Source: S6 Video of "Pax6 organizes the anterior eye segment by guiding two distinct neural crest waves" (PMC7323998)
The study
The authors use live imaging, cell tracking and pax6a/b mutants to ask where the cranial neural crest cells that contribute to the zebrafish eye come from, which routes they take and what guides them.

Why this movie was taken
It accompanies the computer tracking of neural crest cells, as a check by direct local labelling. A living Tg(sox10:mem-tdEosFP) embryo, with no mutation or drug stated, carries a membrane-bound photoconvertible protein in sox10-expressing neural crest cells. Two clusters between the eye primordia were converted from green to red (shown magenta) by a short 405 nm pulse; the dashed circles mark these areas. Converted cells that also contain newly made green protein look white. Light-sheet (DSLM) time-lapse, single panel, dorsal view, anterior up; solid lines outline the eyes and arrows indicate labelled cells. The printed clock runs from 17.5 to about 35.4 hours post-fertilisation (the caption says 18–30). Frame interval and scale are not stated.

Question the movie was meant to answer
What do the locally labelled neural crest cells do over time, and where are they found relative to the eyes?

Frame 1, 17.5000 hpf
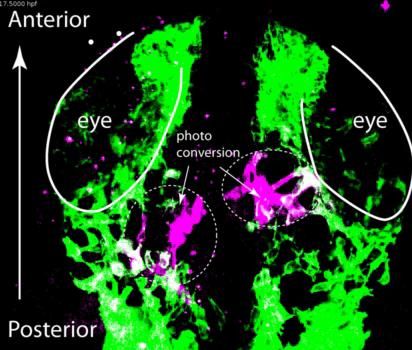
Cranial neural crest cells are migratory cells that leave the dorsal neural tube and, in vertebrates generally, supply facial skeleton, pigment cells and the mesenchyme around the eye, including parts of the cornea, iris and drainage tissue. Here the sox10 promoter drives membrane-bound tdEos, outlining the crest cells and their protrusions. Photoconversion is irreversible, so converted protein follows a cell and its progeny until it is diluted or degraded, while the promoter keeps adding unconverted protein. The test is whether cells lying between the eyes go on to the eye, and by which route.

At 17.5 hpf the crest is already dispersing: behind both eyes, cells form an open network joined by thin processes, continuous with denser populations posteriorly, and some reach the rear margin of the eye. Dense sox10-positive tissue also lies anteromedial to each eye; its identity cannot be settled from this frame.

The converted clusters are not mirror images. One, branched, touches the posteromedial edge of its eye; the other lies farther back, with an elongated group nearer the midline. Cells carrying both forms probably reflect incomplete conversion this early, more than new synthesis. Direction of movement is not yet known.

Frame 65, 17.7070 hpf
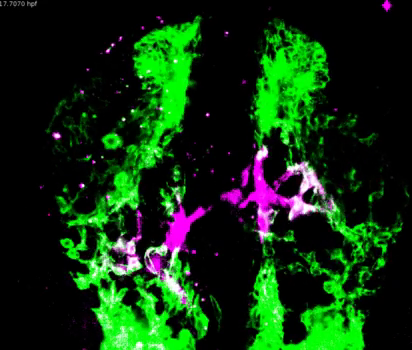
Over about 12 minutes the converted crest cells mainly reshape, without a clear net move toward either eye. This fits the exploratory phase of mesenchymal migration, in which actin-driven protrusions extend and retract faster than cell bodies travel.

The elongated group near the midline started with two short, parallel anterior prongs. It now has a splayed Y shape, with one slender arm reaching toward the midline and the other meeting weakly labelled cells just ahead. The opposite cluster has stretched along the head axis into a cross, its posterior arm nearing the unconverted crest column behind. Its cells against the eye margin keep their contact, spread around open gaps. In other crest studies such contacts help steer cells, by repulsion or by attachment; which applies here is unknown.

A rounded, membrane-outlined cell at one eye could be preparing to divide, but no division is seen. The unconverted network looks thinner, partly because its signal is dimmer overall, so dispersal cannot be inferred from that alone.

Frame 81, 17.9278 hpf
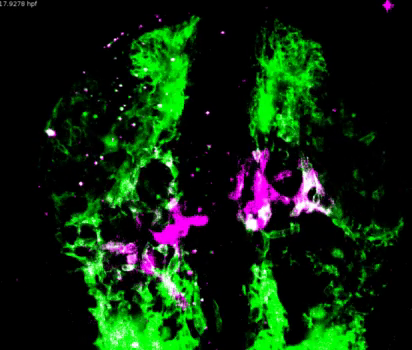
The converted crest cells briefly reach across the midline and then pull back, a fast probing event and not a crossing. The Y-shaped cell's medial arm lengthens over about seven minutes until it appears to touch a process of the opposite cluster. Some three minutes later the bridge is gone: the arm is short with a blunt, swollen tip, and the opposite process has also withdrawn toward its own side. Mutual retraction after touch resembles contact inhibition of locomotion, known in frog and zebrafish crest [PMC5536867], where contact signals locally collapse protrusions. One event cannot prove it; tension could have broken a thin bridge, or the processes could overlap at different depths.

The same cell then tilts and extends a new process posterolaterally, away from the contact, probably repolarising. The opposite cluster's posterior arm shortens into a compact mass, and its link to the eye-margin cells breaks up, although those cells stay at the eye. The rounded cell noted earlier becomes a clean ring and within about three minutes turns into two stacked lobes with membrane between them, so it probably divides. The lobe farther back then dims first, so neither daughter can be followed.

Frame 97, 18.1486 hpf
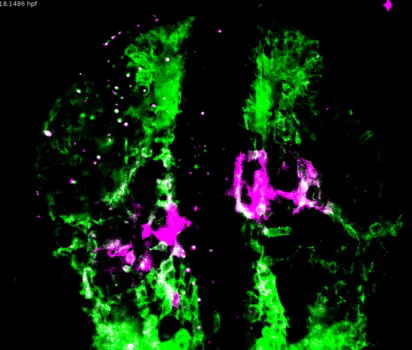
The converted crest cells keep cycling through protrusion and retraction, and the cell beside the midline now loses its medial arm. That arm shortens over about seven minutes, re-extends as a swollen tip on a thin neck, then within about three minutes shrinks to small spikes. No touch with the opposite side is visible this time, which weakens contact inhibition as the main explanation and fits spontaneous actin-driven extension followed by actomyosin contraction. Meanwhile the cell's broad posterolateral lobe becomes a distinct lateral arm, so it is probably repolarising, although its body barely travels.

In the opposite cluster, two cells at the base round up for about seven minutes. They could be retracting their arms or be a pair that has just divided; earlier outlines there overlap too much to tell. By the end the more medial one has drawn out again and helps join a separate medial strand to the main column at both ends, enclosing a gap. The broken link to the eye-margin cells re-forms within minutes and persists, so that break was transient. Apparent joins could be overlap in depth, but the link's persistence suggests real contact. These cells stay at the eye edge; no net advance is evident.

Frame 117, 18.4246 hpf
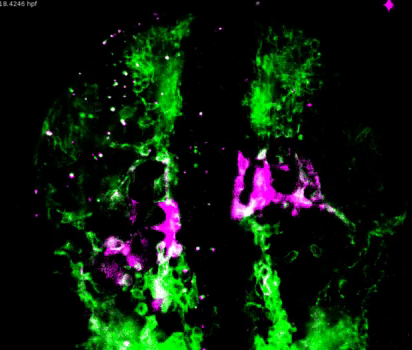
The converted cell beside the midline abandons its lateral arm and realigns along the head axis, so the lateral repolarisation I suggested earlier was not sustained. Over the first seven minutes it still extends both ways, with its lateral edge splitting into fine fingers. In the next ten these shrink to one small point, the medial spikes mostly withdraw, and the body narrows to a spindle bridging sox10-positive cells ahead and behind. Rear contraction and adhesion to these neighbours probably hold it in line; the midline spaces may also confine it.

Across the midline, the medial strand loses its anterior join to the main column after about ten minutes and then shortens and thickens, while the posterior join holds. A medial spike also comes and goes. The link to the eye-margin cells persists, and unconverted cells now form an almost continuous chain behind the cluster. Connections are being remodelled selectively, but neither cluster clearly advances along the eye.

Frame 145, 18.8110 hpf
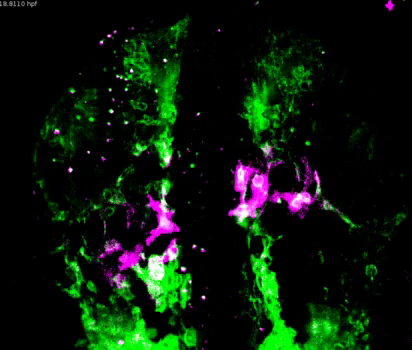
The converted cell beside the midline breaks free of the crest cells behind it, so the posterior adhesion I suggested was holding it in line gave way. Its rear narrows to a neck and parts within about seven minutes, leaving converted membrane on the column behind. The cell shortens, probably by actomyosin contraction, then spreads over the next 15 minutes into a four-armed shape, its longest new arm pointing posterolaterally. It stays attached to cells just ahead, but that chain has itself broken farther anteriorly. This looks like release of tension followed by multipolar probing, without a sustained leading edge.

Across the midline, the medial strand now loses its posterior join, regains its anterior one, and finally reaches back with a thin process: contacts here swap within minutes. A converted eye-margin cell draws in its corners, becomes a bright ring by about 18.7 hpf, and by the end has two lobes with separate outlines. This sequence fits mitotic rounding followed by cytokinesis, so the cell is probably dividing while it stays at the eye. Its link to the column thins almost to a break. Neither cluster has clearly advanced along the eye.

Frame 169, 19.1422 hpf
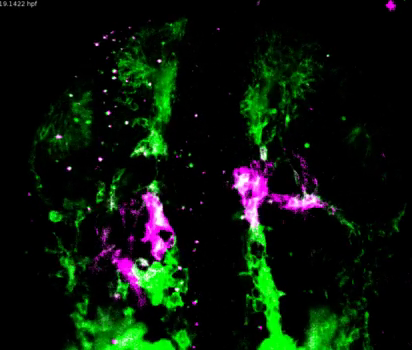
The crest chain beside the midline rejoins, so the rupture in my last note was temporary. The posterolateral arm first reaches toward the column, while the converted cell left at its front shifts medially and forward. Their membranes meet within about 10 minutes and stay joined, around a small gap, as the other arms shorten into an axial strand. Adhesion probably stabilises one arm while the rest retract, though overlap in depth could mimic a join. Farther anteriorly the break persists, and unconverted cells there spread sideways.

Lateral to this strand, another converted cell extends a long process backward beside the unconverted column, so protrusion is not consistently directed toward the eye.

Across the midline, the two converted strands close up into one mass that tapers into the chain behind. The two-lobed cell at the eye margin flattens into a bar, which thickens the nearly broken link to the column into a continuous band. By the end two outlines lie side by side within the bar, which supports a division there, although a neighbouring cell could be one of them. Contacts consolidate, but neither cluster clearly advances.

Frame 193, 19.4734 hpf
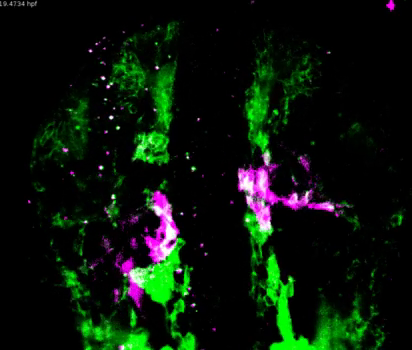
The crest chains stay connected on one side of the midline and come apart on the other. Beside the midline, the rejoined strand holds for the full 20 minutes, which favours real adhesion. Its lateral arm parts from the rear within about 13 minutes, opening the small gap sideways, then reaches back, while the medial strand keeps the connection. Unconverted cells behind draw into a compact mass as a few medial ones string out, although clipped signal hides their individual outlines, and the long backward process lateral to them shortens.

Across the midline, the dense unconverted column pulls away from the cell just behind the converted cluster, leaving only thin processes between them; tension or local repulsion could cause this. The cluster extends short parallel fingers forward and its tail backward, so it elongates in both directions without clearly advancing.

The eye-margin bar breaks up: its medial body loses the column for about 10 minutes and also separates from the lateral body, as daughters of the earlier division would. The medial body then rejoins the column by a thin strand, so the consolidation was temporary. The lateral body becomes slimmer and reaches slightly farther along the eye's rear edge, perhaps the start of spreading there, although the shift is small.

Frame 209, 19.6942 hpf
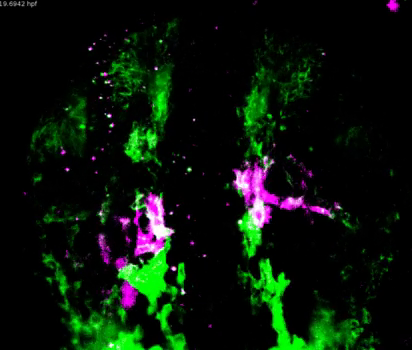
The converted crest cells go on remodelling in place. Beside the midline, the lateral arm reverses its earlier backward reach and grows forward. Within about 13 minutes it nears unconverted processes at the front, enclosing a rounded gap, while the medial strand's pointed tip blunts and its rear sends a short spike toward the midline. The unconverted mass behind tapers forward and keeps only its medial contact, probably pulled taut there as the lateral contact opens. The backward process lateral to it first lengthens, then shortens and thickens, consistent with protrusion followed by contraction.

Across the midline, the thin processes that still bridged the break in the crest chain are lost within about 10 minutes. The converted tail contracts into a rounded end as the cell behind it draws out backward, so these neighbours stay attached while the chain separates.

The eye-margin cells gain no further ground laterally, which weakens my suggestion of spreading; the whole tissue drifts slightly together, so that shift is not migration.

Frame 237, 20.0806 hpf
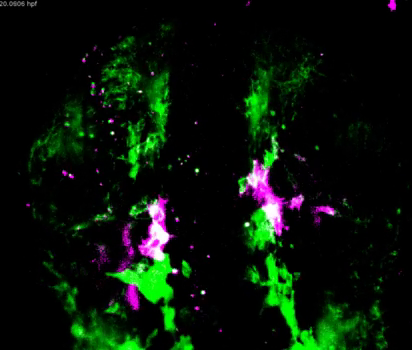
The converted cells beside the midline draw together into one compact axial strand. The lateral arm is pulled against the medial strand within about ten minutes, closing the gap, while the rear regains a broad join to the unconverted mass. Contraction and cell-cell adhesion probably drive this together. Overlap with unconverted membrane or new tdEos synthesis could explain the stronger double signal.

The unconverted mass meanwhile extends a pointed process toward the eye, and beside it converted membrane lines up into a slender forward strand. Both are lateral probing so far, without clear cell-body travel. Farther ahead, unconverted cells reach backward and narrow the anterior break.

Across the midline, the converted cluster narrows into an oblique spindle as an unconverted cell at its front extends a thin process forward. The cell behind shortens and rounds up, and the chain break there persists. The eye-margin link separates again, and those cells part from each other but stay put, so this contact remains unstable.

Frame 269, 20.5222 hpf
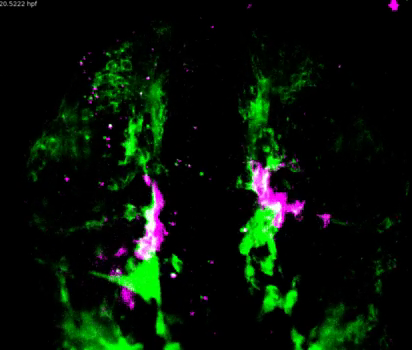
The crest chains beside both midline edges are reconnecting. Beside the first midline edge, the converted strand grows forward over about 25 minutes while its rear stays joined to the unconverted mass. It narrows as unconverted cells ahead reach back, nearly closing the anterior break. This is elongation along the head axis more than whole-cell travel, probably actin-driven protrusion at the front with adhesion at the rear.

The unconverted mass behind becomes triangular and sends its pointed process farther toward the eye. The slender converted strand beside it shortens and fragments after about 10 minutes, so that forward probe was not sustained.

Across the midline, the long-standing chain break closes: unconverted cells loosen from the column, move forward and join the mass behind the converted cluster within about 15 minutes. A new gap then opens farther back, suggesting cells advance by leaving one neighbour and joining the next. The eye-margin link re-forms, but the outermost converted cell only shortens, without clear advance along the eye.

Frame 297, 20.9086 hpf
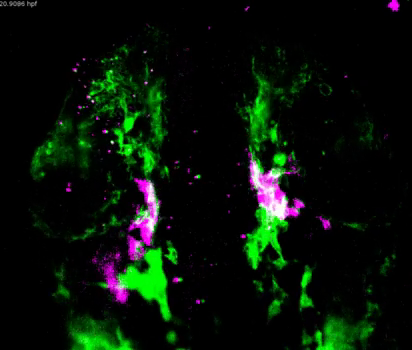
The crest cells beside the first midline edge stop advancing forward and separate at the rear. The strand's rear first splays lateral fingers. Within about 17 minutes, converted membrane there forms a distinct lateral piece, and by the end the strand's broad join to the unconverted mass has narrowed to a gap. The thin front tip has also blunted, so the elongation in my last note was not sustained. Rear contraction and weakened adhesion probably release these cells, though movement in depth could open similar gaps.

Farther toward the eye, the converted patch beside the mass enlarges into a speckled sheet as the mass's pointed process shortens. This could be spreading lamellae or deeper membrane coming into view. Unconverted processes now trace the eye's rear margin more continuously.

Across the midline, the converted cluster extends a slender process forward, while the cells behind it thin out and separate. The outermost converted cell stays isolated at the eye edge, without clear advance.

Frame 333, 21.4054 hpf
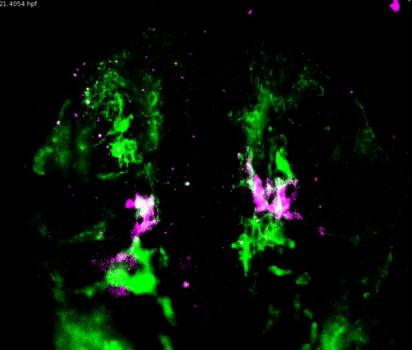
The converted strand beside the first midline edge stops stretching forward and contracts toward its rear. Its front tip withdraws over about 25 minutes as the body shortens, thickens and puts out a small bleb-like lobe toward the eye. The unconverted cells ahead round up and pull forward, so the anterior break I described as nearly closed widens again. At the rear, the detached converted piece settles onto the unconverted mass within about seven minutes and bends into an arc. The mass then reaches forward and rejoins the strand through a thin neck, so the rear separation was temporary. Its own tail pinches off, probably where tension exceeded adhesion. The mass also spreads over the speckled sheet, although overlap in depth could explain the double signal.

Across the midline, gaps open within the converted cluster, leaving two linked columns. A round unconverted cell ahead becomes a spindle, probably polarising. The unconverted cells behind loosen into a spiky lattice and largely detach. The eye-margin cell dims but stays put: neighbours exchange without net advance toward the eye.

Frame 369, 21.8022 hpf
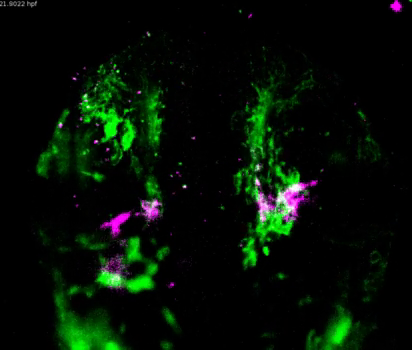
One converted crest cell leaves the strand beside the first midline edge and travels laterally and backward toward the eye, the clearest cell-body movement so far. Over about 17 minutes the lobe I called bleb-like lengthens into a spindle. It then pulls away until only a thin trailing thread remains, so it was more likely the front of this separate cell. It shows almost only converted protein beside a double-labelled neighbour, which supports distinct cells. Actin-driven protrusion with weakening rear adhesion probably frees it. The cell left behind compacts into a spiky shape.

The thin neck to the unconverted mass breaks within about 10 minutes, and the mass then splits.

Across the midline, the unconverted cells behind regain broad contact with the converted cluster, and the unconverted spindle ahead merges with its front. The lateral column extends a pointed process toward the eye, mostly in the last few minutes, so it may not last. The eye-margin cell is no longer distinguishable; dilution, movement in depth or loss could explain this.

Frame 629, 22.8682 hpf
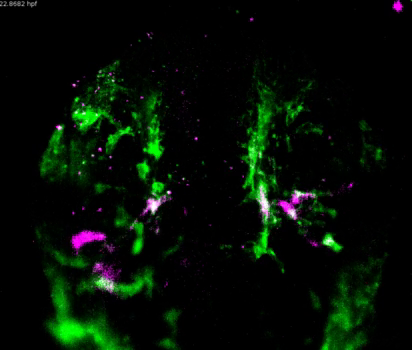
Crest cells on both sides now move toward the eyes, so repeated probing gives way to net displacement. The freed converted cell goes farther laterally and slightly backward. Within about 25 minutes it stretches into two swellings joined by a thin neck, with a long process trailing toward its old strand. Half an hour later it is one thick crescent, arguing against division and suggesting that cell contents squeezed into the leading part before the rear retracted, probably by actomyosin contraction.

The cell left behind lengthens along the axis, then turns oblique, reaching posterolaterally toward an unconverted cell. Unconverted cells string out ahead of it.

Across the midline, the lateral column's pointed process is lost and that column forms a ring. In the following half hour it separates from the medial column, and converted and unconverted cells fan out toward the eye, perhaps through mutual repulsion. Converted fragments lie farther out; whether these are cells or shed membrane is unclear. The medial column stays aligned along the head axis, so cells from one cluster take different paths.

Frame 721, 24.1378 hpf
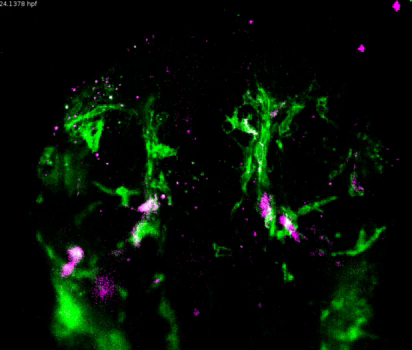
The labelled crest now takes several routes around the eyes, and a crest cell divides on the way. On the first side, the freed converted cell turns backward within about 25 minutes, bends repeatedly, then slows near the eye's rear lateral margin. It gains unconverted signal, suggesting new tdEos synthesis, although overlap could contribute. The strand it left extends a posterolateral arm, retracts it, and ends as two converted pieces, one against an unconverted cell; separate daughters cannot be established. A neighbouring unconverted cell advances and reaches toward the eye.

Across the midline, the lateral converted cells rejoin the medial column within about 13 minutes, so that separation was temporary, before parting again. Double-labelled membrane travels forward inside the medial column within about 35 minutes, probably cells following their neighbours, and later lies at its medial edge. The double-labelled outer cell resolves into two by about 23.4 hpf: an unconverted cell that lengthens along the eye's rear edge, and a smaller converted one left behind it. Farther out, a converted fragment now coincides with unconverted membrane, favouring a cell over debris. Over the front of this eye, an unconverted cell rounds into a ring at about 23.0 hpf and becomes two touching rings by 23.2 hpf, a clear division.

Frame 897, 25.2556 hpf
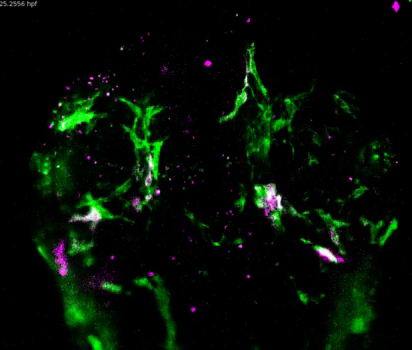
Converted crest cells from neighbouring positions now take different routes around the same eye. On the first side, one of the two pieces first stretches laterally while tethered to the medial column. It detaches within the next 20 minutes and spreads into a multi-armed shape with unconverted membrane along the eye's rear edge. The other lengthens forward within the medial column. Protrusion along each route and release of rear adhesion probably drive this divergence; whether the cells are sisters remains unknown.

The freed converted cell lengthens but stays near the rear lateral margin. Unconverted membrane separates from it, leaving it almost purely converted, so my suggestion of new tdEos synthesis there now looks wrong; overlap with a neighbour fits better.

Across the midline, double-labelled membrane advances to the column's front and stretches thin, while a converted group stays at its base. The lateral converted cell leaves the column base, mostly after the first 25 minutes. It sends a thin leading process along the eye's rear edge and by about 25.2 hpf lies there as a spindle, so this side also supplies its eye margin. The authors' arrows support the outer fragments being cells, although the farthest, briefly ring-shaped one fades.

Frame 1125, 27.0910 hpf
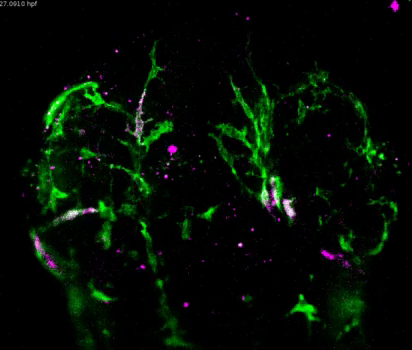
Crest cells are now spreading around the rims of both eyes, and one converted cell probably divides there. On the first side, the freed cell thins into a spindle at the rear lateral margin, then draws in its ends and becomes a compact oval at about 26.8 to 26.9 hpf. By 27.1 hpf it has stretched into two converted pieces joined by a thin neck. Rounding and then splitting fits mitosis, although two cells overlapping and parting cannot be excluded.

The multi-armed shape resolves into a converted cell and an unconverted neighbour, so I had merged at least two cells. The converted one lies along the head axis until about 26.0 hpf, then swings crosswise and stretches along the eye's rear edge, probably by protruding along the eye surface. In the medial column, another converted cell lengthens, compacts into a spiky body near 26.6 hpf, then stretches farther forward, an inchworm-like advance. The authors' arrows also mark a double-labelled cell at this eye's anterolateral rim.

Across the midline, the converted base group stays put until about 26.6 hpf, then separates into axial spindles and a posterolateral piece. The converted spindle stays on the eye's rear edge. The arrowed anterolateral cell briefly looks ring-shaped, then is lost from view. Unconverted cells form near-continuous arcs around parts of both eyes.

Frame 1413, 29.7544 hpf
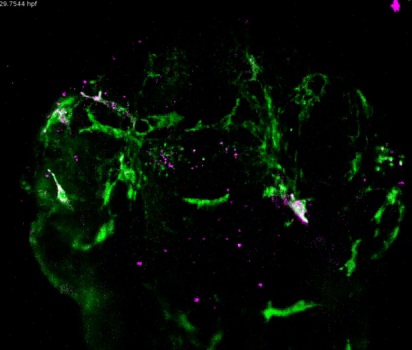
Converted crest cells are now moving onto the first eye by at least two routes. The cell along its rear edge shortens into a hook by about 27.8 hpf, then becomes three-armed farther forward, over the eye. By 29.1 hpf it is a spindle with a long anterolateral process, and it then changes little. The medial-column cell does not keep advancing forward as I described: it contracts into a star, extends two competing arms by 28.4 hpf, loses the medial one, and shifts into the lateral arm along the eye's front edge. Selective stabilisation of one protrusion, followed by actomyosin contraction, probably turns it.

Double-labelled membrane re-emerges as a thin process at the anterolateral rim from about 27.8 hpf and thickens. It lies near the cell the authors marked there earlier, but the two cannot be linked. The two converted pieces of the freed cell separate completely by about 27.2 hpf, move apart along the rear lateral margin and then fade. Sharing the label between daughters would hasten this, and depth or bleaching could add to it.

Across the midline, the posterolateral piece rounds up, then elongates near the column's base; the outer converted cell fades on the rear edge. Unconverted processes from both columns meet at the midline by about 29 hpf, then the bridge thins.

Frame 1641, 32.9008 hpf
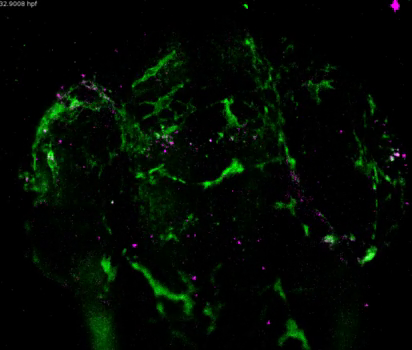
Another converted crest cell from the second cluster now migrates along the rear edge of its eye, following the path the earlier outer cell took. From the column base it stretches posterolaterally into a spindle, and by 30.8 hpf a frayed leading process curves round the rim. By about 31.4 hpf its bulk has shifted to the front of that track, while faint converted membrane stays at the column base. Protrusion along the eye surface followed by rear contraction probably moves it. Unconverted cells on the lateral rim approach its tip, nearly completing an arc, but the gap then persists. Its front now shows as a second body ahead of the bulk, and by about 32.2 hpf the two lie side by side; one branched cell or two cells would fit. By 32.9 hpf they are small, dim patches; dilution, bleaching or depth could explain this.

On the first eye, the converted process at the front bends into a thin arc along the rim. The spindle over the eye cannot be followed reliably among double-labelled patches there. Between eye and forebrain, unconverted cells line up as oblique, roughly parallel strands.

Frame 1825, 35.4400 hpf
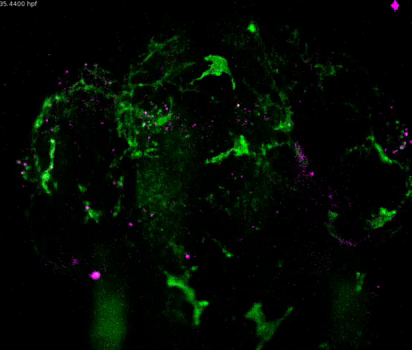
The crest now maintains a loose covering around the eyes while a few cells keep moving. On the second eye, converted membrane becomes barely visible along the rear rim from about 33.7 hpf, then by 35.0 hpf reappears there as a thin curved strand. Movement in depth therefore fits better than outright loss, though a different cell could have arrived. Other converted membrane remains at the column base, so not all labelled material left.

On the first eye, the converted front arc breaks into fine specks, probably through dilution, bleaching or membrane turnover. An unconverted cell behind that eye elongates forward and moves onto its rear part by about 34.2 hpf, then slows.

At the midline, the unconverted bridge withdraws by 35.0 hpf. The bright cell farther forward repeatedly turns, contracts and extends as it advances. Its sustained sox10 reporter suggests a pigment-cell or glial precursor, but its fate is untested.

Overall, cells labelled between the eyes reached both eye margins by several routes, through repeated probing rather than steady directed travel.

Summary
Neural crest cells travel by extending actin-driven protrusions, swapping adhesive contacts and pulling up the rear by contraction, a mechanism known elsewhere that fits the shapes seen here. Photoconverted tdEos marks cells that began between the eyes, while sox10-driven synthesis keeps adding unconverted protein. From 17.5 to about 21.4 hpf both clusters mostly remodelled in place: arms grew and withdrew, and contacts broke and re-formed within minutes. From about 21.5 hpf one cell left the first cluster and moved posterolaterally, reaching the rear lateral eye margin by about 24 hpf, where it probably divided near 26.9 hpf. Others stayed in the medial column or moved forward within it. A cell of the second cluster reached its eye's rear edge by about 25.2 hpf, and another followed by about 31 hpf. By 25–27 hpf cells on the first side took separate rear and medial-to-front paths, and converted membrane lay over that eye by 29 hpf. By 35.4 hpf converted signal was sparse, while unconverted crest formed a loose, incomplete covering around both eyes.

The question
The movie answers partly. Locally labelled crest cells first probe in place, then disperse along several routes: posterolaterally to the rear rim, and forward through the medial column to the front rim. Dorsal and ventral crest routes around the optic cup are known in zebrafish [PMC7785809]. Some converted cells of the second cluster already touched its eye at 17.5 hpf, so their presence there is not evidence of migration. The clearest evidence is the freed cell at 21.5–24.1 hpf, the second cluster's cell reaching the rear edge at 24.6–25.3, the diverging cells at 25.3–29.8, and the later rear-rim cell at 30.8–31.4. At 35.4, a thin converted strand remains on the second eye's rear rim, with specks elsewhere. Fading signal, cell division, overlap in depth and identity gaps prevent complete lineages, cell counts or final fates from being established.

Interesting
1. Crest chains repeatedly break and rejoin before net travel (17.9–21.4 hpf). Another embryo in this study, seen from the side, shows its crest cluster above the eye dissolving after about 22 hpf, so the change is not peculiar to this one. Weak, reversible adhesion may let cells exchange neighbours while staying grouped. I am fairly confident of the remodelling, less of the mechanism, since overlap in depth can mimic contact. Three-dimensional imaging with a cadherin reporter, and cadherin disruption in crest, would test it.

2. Neighbouring cells from one cluster take different routes (23–29 hpf). Position, local cues or prior commitment could decide. The divergence is convincing; its cause is unknown. Converting single cells at mapped positions, transplanting them between positions and following their fates would separate these explanations.

3. A medial-column cell of the first cluster extends two arms, loses the medial one and shifts into the lateral arm (about 28.4–29.8 hpf). An eye-surface cue may stabilise one protrusion. I am moderately sure of the sequence, but it is one cell. Imaging actin and myosin reporters in many cells, with local eye ablation or altered matrix, would test it.

4. Crest cells divide while populating the eye: clearly over the second eye (23.0–23.2 hpf), and probably at both eye margins in converted cells (18.7–19.5 and 26.8–27.2 hpf). Division shares out converted label, so late fading need not mean cell loss. A nuclear reporter alongside the membrane label would settle the uncertain cases.

